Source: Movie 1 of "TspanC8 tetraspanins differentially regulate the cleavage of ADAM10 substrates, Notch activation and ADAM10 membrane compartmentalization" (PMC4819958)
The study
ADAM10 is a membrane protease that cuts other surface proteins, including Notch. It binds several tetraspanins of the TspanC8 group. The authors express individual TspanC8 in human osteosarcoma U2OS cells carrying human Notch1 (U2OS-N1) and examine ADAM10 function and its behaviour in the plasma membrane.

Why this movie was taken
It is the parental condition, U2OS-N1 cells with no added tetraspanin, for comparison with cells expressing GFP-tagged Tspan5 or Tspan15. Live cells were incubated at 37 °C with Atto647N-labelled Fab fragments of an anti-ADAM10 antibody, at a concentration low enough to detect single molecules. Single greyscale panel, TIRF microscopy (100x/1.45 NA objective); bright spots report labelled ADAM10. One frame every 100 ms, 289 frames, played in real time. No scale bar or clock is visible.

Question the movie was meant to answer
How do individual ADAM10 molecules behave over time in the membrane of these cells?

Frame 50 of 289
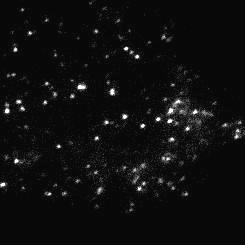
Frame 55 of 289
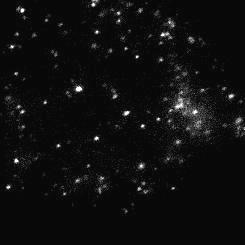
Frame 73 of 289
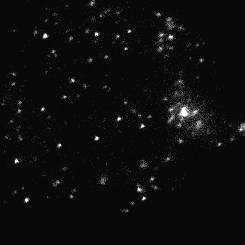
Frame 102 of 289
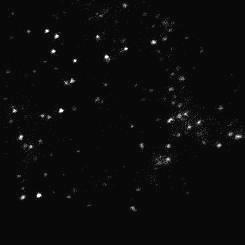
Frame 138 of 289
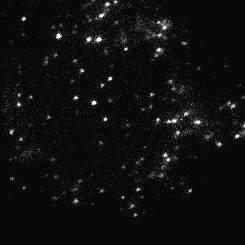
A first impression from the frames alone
A lower-margin site holds ADAM10, is empty for seconds, then holds it again at the same place. Seen: a compact spot stands at the same marginal position, within my by-eye precision of a fraction of a spot width, in sampled frames from about 50 to 91. I see none there in the sampled frames 99-157. A spot is again at that point in 165-166, faintly in 175, and from 190 to 239. The apparent gap of about 7 s is longer than the roughly 3 s gap of the reused site described beside the crowded membrane. Inference: a durable trap that captures successive ADAM10 molecules is more likely after so long a dark period, and two independent reused sites would make recurrence a property of the membrane rather than a coincidence. Alternatives: one fluorophore in a long dark state, chance recurrence along a narrow edge where many spots pass, or a membrane point that touches the glass intermittently.

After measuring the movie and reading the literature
The "empty" spot never fully goes dark
A bright ADAM10 spot at the cell's lower edge seems to vanish and return seconds later, but a dimmer spot can be measured there through the gap, so this site does not show a trap that empties and refills; why its brightness changes is not settled, with dye blinking on one immobile object the likeliest reading.

The first reader saw a spot of labelled ADAM10 at the lower cell margin, then nothing for about seven seconds, then a spot again at the same point, and proposed a durable trap that captures successive molecules.

What cannot be tested comes first. The movie has one colour, clipped 8-bit compressed frames and no record of dyes per Fab, so the identity of successive emitters and the cause of the brightness changes remain unknown.

The two bright phases are seen: about frames 31-93 and 190-245. The empty interval is not. At frame 94 brightness falls about ninefold in one frame, yet a compact spot remains. The band-pass signal is under the empty threshold in only 6 of 96 frames between 94 and 189, never for more than 2 in a row, whereas after frame 262 it is under it in 24 of 27. Only 1 of 110 control points on the margin is occupied as often during 94-133. Of 12 sampled frames in the supposed gap, 11 hold signal, and from 134 the spot is plain. The gap in the still frames is therefore a contrast effect and the reader's own refutation test is met. The second refutation test is also met in part: the early and late centroids differ by 0.8-1.0 px, about 125-160 nm, mainly in x, more than the x drift of a reference spot (0.27 px) though its y range is 0.48 px.

Why the brightness changes is inference. I favour one immobile labelled object with switching dyes, about 0.5, because the steps take one frame and no visible spot lies within 15 px before the jump at 190. Recovery at 134-138 goes with brightening of the whole field, so focus or TIRF contributes.

Several results go against that reading. The centroid offset suggests more than one emitter. A mobile spot overlaps the site at 164-167 and leaves. Across all dwell sites, sharp brightenings follow a nearby spot in 34 of 67, 48 of 71 and 16 of 26 cases, above random rates of 18-24%, so movement in and out of sites is common elsewhere. I also withdraw that the first occupant was seen to diffuse in: the link between frames 30 and 31 is a 4 px jump. Shared occupancy or exchange without emptying gets about 0.3.

Stationary spots recur more than chance in 3 of 3 movies, but only 5 of 98 pairs have a mostly empty gap. The pattern is not special to this cell or condition.

Fig. 6, Fig. 9 and the supplement show confinement and edge enrichment, no site reuse. The nearest opened paper, PMC4036545, already describes CD9 trapped for seconds in exchanging areas. Nothing established here is new.

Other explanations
(1) Two or more ADAM10 molecules sharing or exchanging at one small site without it ever being empty: about 0.3. For: x offset; a mobile spot reaches the site at 163-164, overlaps it to 167 and is gone by 168 while the dim spot stays; arrivals enriched at other sites. Against: no visible incomer at 190; a Fab binding from solution would also fit, and the Methods passages read state no wash.
(2) The reader's trap, truly empty then refilled: under 0.05. Longest near-empty run in the gap is 2 frames.
(3) Margin lift or focus as main cause: about 0.1. For: lower strip 13.1->9.6->16.9, site-strip correlation 0.70 over 94-189. Against: one-frame steps not shared by the field; the steady reference spot is at the top of the cell and cannot test the lower edge.
(4) Label stuck to glass: about 0.05. Dwells outside the cell 0/191, 1/151, 0/87, but clipped blacks limit this, and it cannot be excluded under the cell.
Chance recurrence is not scored separately: the site is occupied throughout. Stale compression blocks are unlikely (signal varies 5-46 and ends at 262).

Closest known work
Nearest opened: PMC4036545 (passages): diffusing CD9, Atto647-Fab tracking, is transiently trapped in tetraspanin-enriched areas, which exchange with the rest of the membrane, for seconds. Same method and idea of a site with changing occupants; differs in protein and in having the area marked independently. Left as new after this check: nothing established; only the untested possibility of ADAM10 exchange at one site.
Artefact precedent, opened in passages: PMC3774629, Atto647N conjugates adhere non-specifically and appear immobile.
Others: PMC5691105 (passages, a check, plus abstract), prion protein and Thy1 immobilised for seconds, no revisiting found with my terms. PMC10170156 (passages), EGFR confined in tetraspanin nanodomains, no single-site refilling seen. PMC6892437 (opened, keyword search no match; abstract), ADAM10 endocytosis. PMC4648588 (abstract only), immobile EGFR in clathrin-coated pits.

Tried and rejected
Duplicated frames: none. Global dimming: reference spot does not dim when the site does, but it is far away. Whole-movie site-strip correlation was undefined (nan) and is not used. Withdrawn from my first version: that the first spot was shown to diffuse in. A spot is near from frame 10, but between frames 30 and 31 the peak jumps (142,190)->(138,190), 4 px or about 0.6 um, too far for a confident link, so two molecules are possible. Also corrected: drift bound (0.27 px x, 0.48 px y, not 0.2). Recurrence against a randomised null is not counted as evidence for traps.

